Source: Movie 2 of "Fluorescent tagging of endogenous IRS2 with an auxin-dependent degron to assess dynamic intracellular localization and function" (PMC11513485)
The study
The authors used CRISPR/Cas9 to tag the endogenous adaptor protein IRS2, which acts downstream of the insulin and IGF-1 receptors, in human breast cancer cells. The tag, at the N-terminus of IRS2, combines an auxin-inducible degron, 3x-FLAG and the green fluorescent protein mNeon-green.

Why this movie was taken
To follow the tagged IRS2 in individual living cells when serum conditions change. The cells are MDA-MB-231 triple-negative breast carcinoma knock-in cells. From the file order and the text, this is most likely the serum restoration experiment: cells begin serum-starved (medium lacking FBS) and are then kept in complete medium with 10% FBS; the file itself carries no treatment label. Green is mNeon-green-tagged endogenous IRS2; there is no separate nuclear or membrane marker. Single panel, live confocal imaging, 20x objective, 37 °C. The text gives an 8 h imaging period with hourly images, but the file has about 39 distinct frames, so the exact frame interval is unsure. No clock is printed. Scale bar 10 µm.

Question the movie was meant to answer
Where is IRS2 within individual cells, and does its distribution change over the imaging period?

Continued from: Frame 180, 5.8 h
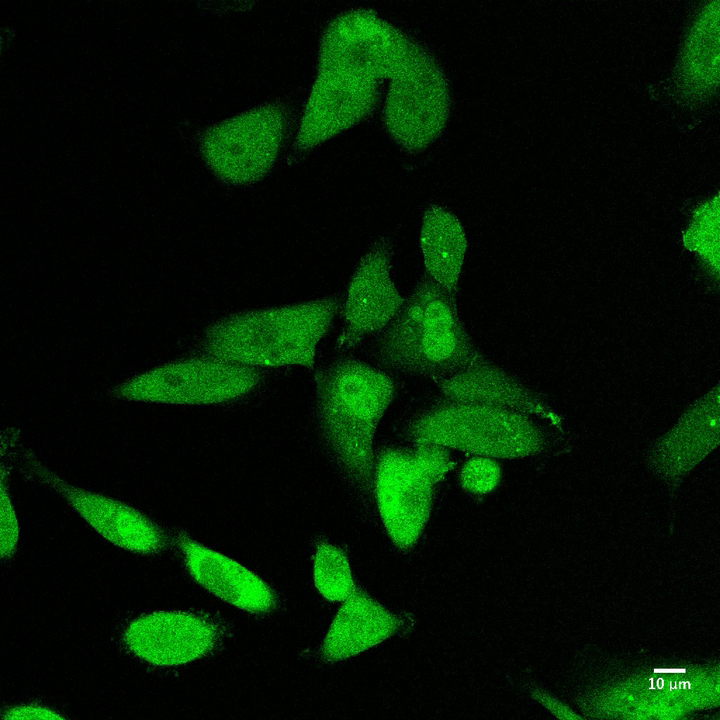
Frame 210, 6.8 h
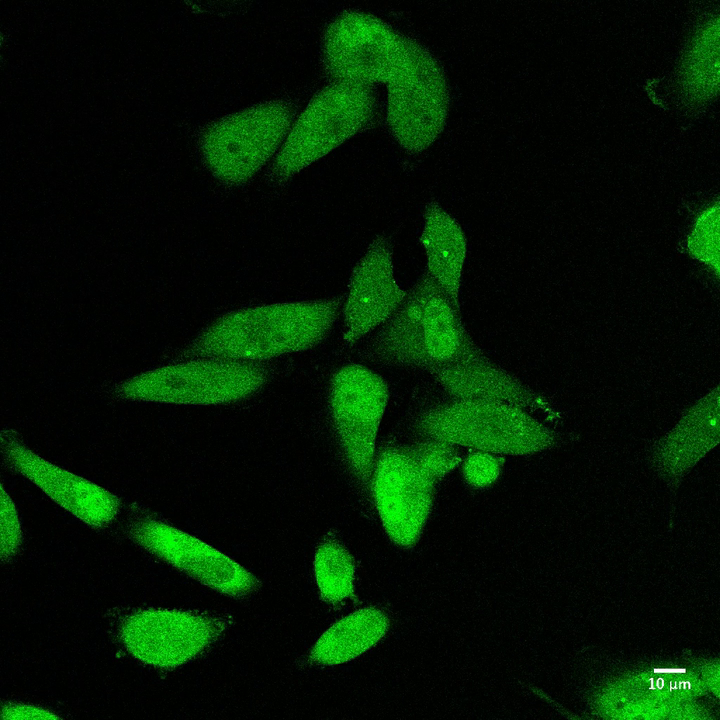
The two spindle neighbours are both migrating away from the cluster and carry opposite IRS2 patterns with them. The lower cell's body has advanced roughly 10 µm while its IRS2-poor oval has hardly moved, so the oval now lies near the trailing end. Nuclei often lag behind in migrating cells, which makes this oval more likely a nucleus than a vacuole. The leading cell keeps its IRS2-rich nucleus, also at its rear, though with less contrast than when it was first distinct.

In the cluster, the lowest cell's bright patch now shows two clear nucleolus-like gaps, which supports reading it as the nucleus. The cell above it has contracted into a teardrop, and its nucleus stands out less; its nuclear signal held while its cytoplasm brightened, so thicker cytoplasm is the likelier cause in this step. The waisted nucleus looks smoother and continues to dim, now about 30% below its first level, with its small companion dimming alongside. That cell's spread body argues against masking by thick cytoplasm, so gradual loss of nuclear IRS2 is the better reading there.

The flanking lobe again holds a bright oval, so the neighbouring sphere, now slightly blebbed, may not be that lobe's detached cell. The former triangular pair has separated into two ovals.

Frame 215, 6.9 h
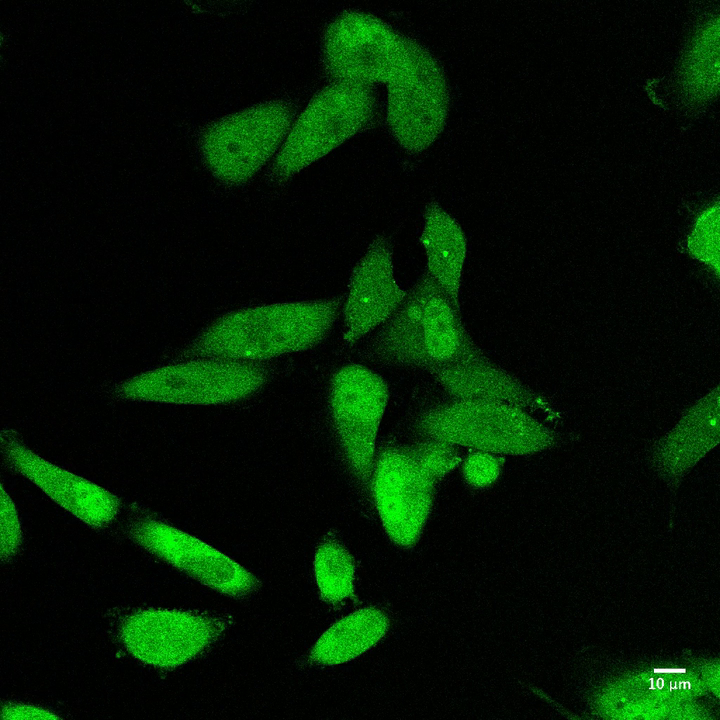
Neither the cells nor their IRS2 visibly changed. The small blebs on the sphere and the frayed margins keep their exact form, so this is probably the same image held again, with no independent evidence on how long IRS2 stays nuclear.

The held view does suggest that "diffuse" cells also have nuclear IRS2. Several of them, including the leftmost top cell and the touching pair left of the cluster, show small dark spots that resemble nucleoli, surrounded by signal about as bright as the cytoplasm. If these are nucleoli, IRS2 is similarly concentrated on both sides of the nuclear envelope there, and the enriched and IRS2-poor cells are two ends of a range. Small vacuoles could look similar.

The small body beside the waisted nucleus is now round, with a gap and no visible stalk. That weakens my nuclear-bud reading and favours a micronucleus, although a stalk could lie outside the focal plane.

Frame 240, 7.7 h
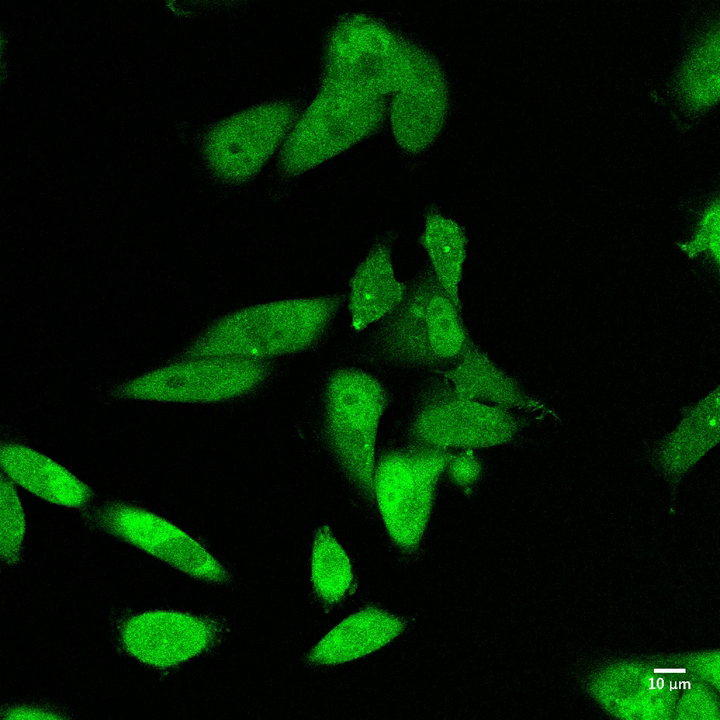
The IRS2-poor oval in the lower spindle cell has now moved forward with its cell, by roughly 10 µm, after lagging in the last real step. It has elongated and keeps a darker, nucleolus-like spot. A nucleus being drawn along as the trailing end retracts would probably behave this way. The cell ahead has also advanced and keeps its IRS2-rich nucleus, so migrating neighbours still hold opposite distributions.

In the cluster, the once-waisted nucleus is smoother and still enriched, at about twice its cytoplasm, but its signal is now about 35% below the first image and its companion is faint. It has also widened by roughly a fifth, which dilutes IRS2 but does not account for the whole fall. The teardrop cell's nucleus stands out slightly more than in the last step, at about 1.6 times its cytoplasm, still well below its early level of more than 2.

The two small cells above have shrunk slightly and gained ragged edges, and the overlapping pair is parting, leaving thin threads that are probably retraction fibres. The nearby sphere is smaller and dimmer, with tiny bodies beside it, which favours apoptotic debris without proving it.

Near the end of imaging, the nuclei that began IRS2-rich have moved the same way, toward a more even distribution, by different amounts. Steady field brightness argues against bleaching.

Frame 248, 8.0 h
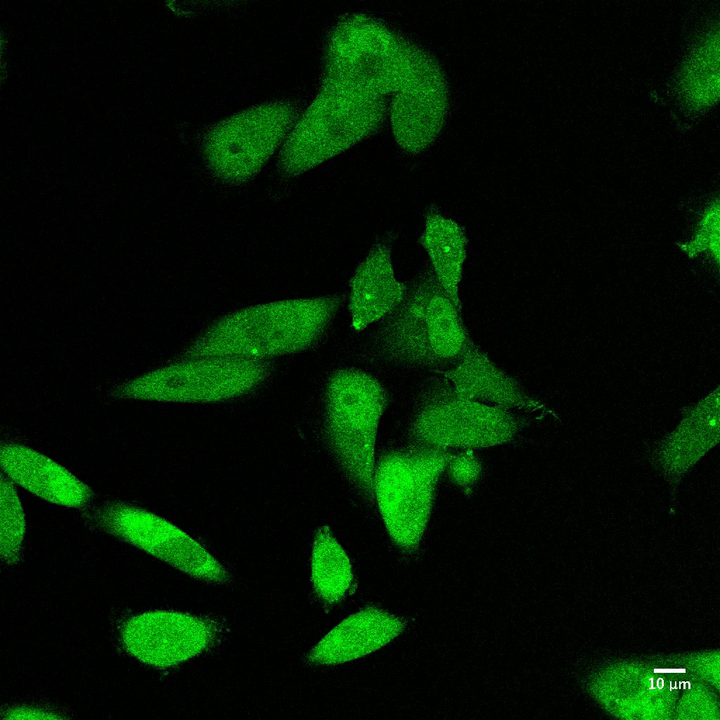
Neither the cells nor their IRS2 visibly changed. Even the retraction fibres at the tip of the parting pair and the tiny bodies beside the sphere keep their exact form, so this is probably the last image held again, with no independent evidence of nuclear retention.

Real remodelling came in eight steps between nine images, matching hourly imaging. Across them, IRS2 became less concentrated in the nuclei that began rich in it: the clearest one lost about 35% of its signal, and the nucleus-to-cytoplasm ratio fell in the other followed cluster cells and the upper spindle cell. The lower spindle cell stayed IRS2-poor in its probable nucleus from about midway. If serum was restored here, a gradual net movement out of nuclei over hours is one fitting response, through faster export, slower import or weaker retention. Loss of the nuclear pool by turnover, nuclear spreading and thicker cytoplasm could add to it, and cells that were diffuse from the start hide any such change. Shifts completed within an hour would be missed. Blocking nuclear export would test the idea, and a nuclear marker would confirm the compartments.

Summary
IRS2 carries signals from activated insulin and IGF-1 receptors to PI3K, known work that places it in the cytoplasm and near the membrane. In these cells the endogenous adaptor was also in probable nuclei. At 0 h most cells held it diffusely, while four clustered neighbours enriched it in nucleus-like ovals, and several rounded cells blebbed. By 0.9 h most blebs had given way to ruffled, spreading margins, and by 1.9 h many edges were smooth. Serum probably helped through PI3K and Rac, but reattachment could do the same.

Cells then migrated, retracted tails and separated, while nuclear enrichment gradually weakened. The clearest nucleus lost about 35% of its signal by 7.7 h, and contrast fell in the other enriched nuclei that could be followed, mostly from about 2.9 h. A spindle cell showed the opposite pattern from 3.9 h, with an IRS2-poor oval. Near the end some cells frayed and a small sphere shrank. The file holds nine images, probably hourly, so faster changes were missed.

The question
The movie answers partly. IRS2 occupies the cytoplasm and probable nuclei, with minor cytoplasmic dots and no continuous membrane rim. Its balance differs between cells: the 0.0 and 1.9 h frames show enriched nuclei best, and 3.9 and 5.8 h show the IRS2-poor oval. The distribution does change. Nucleus-to-cytoplasm ratios fell from about 2.5 to 2.2, from above 2 to 1.6 and from as much as 2.1 to 1.2 in three cluster cells, and from 1.7 at 1.9 h to 1.3 at 6.8 h in the upper spindle cell. Field brightness stayed steady, which argues against bleaching. This fits slow net loss of IRS2 from nuclei, as a serum response would predict if starvation had enriched it there. Enrichment was not abolished, diffuse cells could not report a shift, one flanking nucleus could not be followed confidently, and thicker cytoplasm, nuclear spreading and focus contribute. Without a nuclear marker, a confirmed treatment label or a matched starved control, serum's role remains unproven.

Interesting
1. Nuclear IRS2 falls over hours in separate cells, while another, unlabelled movie of the same study (Movie 1) shows the reverse, with nuclei that start dark or even becoming enriched in several cells. Opposite serum changes could explain the pair, with nuclear IRS2 rising in starvation and falling on refeeding. I am fairly confident of the two directions, but not of the treatments. Matched labelled controls, a nuclear marker and export inhibition would test it.

2. Neighbours in one medium hold opposite IRS2 patterns, including two migrating spindle cells. Cell-cycle stage, kinship or differing import and export could explain this. A cell-cycle reporter and lineage tracking would test it.

3. A small IRS2-containing body accompanies one enriched nucleus throughout and dims with it, by about a third. It could be a micronucleus able to import IRS2, or a nuclear bud, since a possible stalk appeared at 3.9–4.0 h. Its persistence is clear; its identity is uncertain. DNA and lamin labels in z-stacks would decide, and photobleaching recovery would test exchange with the main nucleus.

4. IRS2-bright dots persist in several cells and stand out in two small cells that fray near 8 h. They could be signalling endosomes, aggregates or autofluorescent lysosomes. Confidence in any identity is low. Untagged cells, auxin-induced IRS2 depletion, and endosome, lysosome and caspase markers would separate these possibilities.

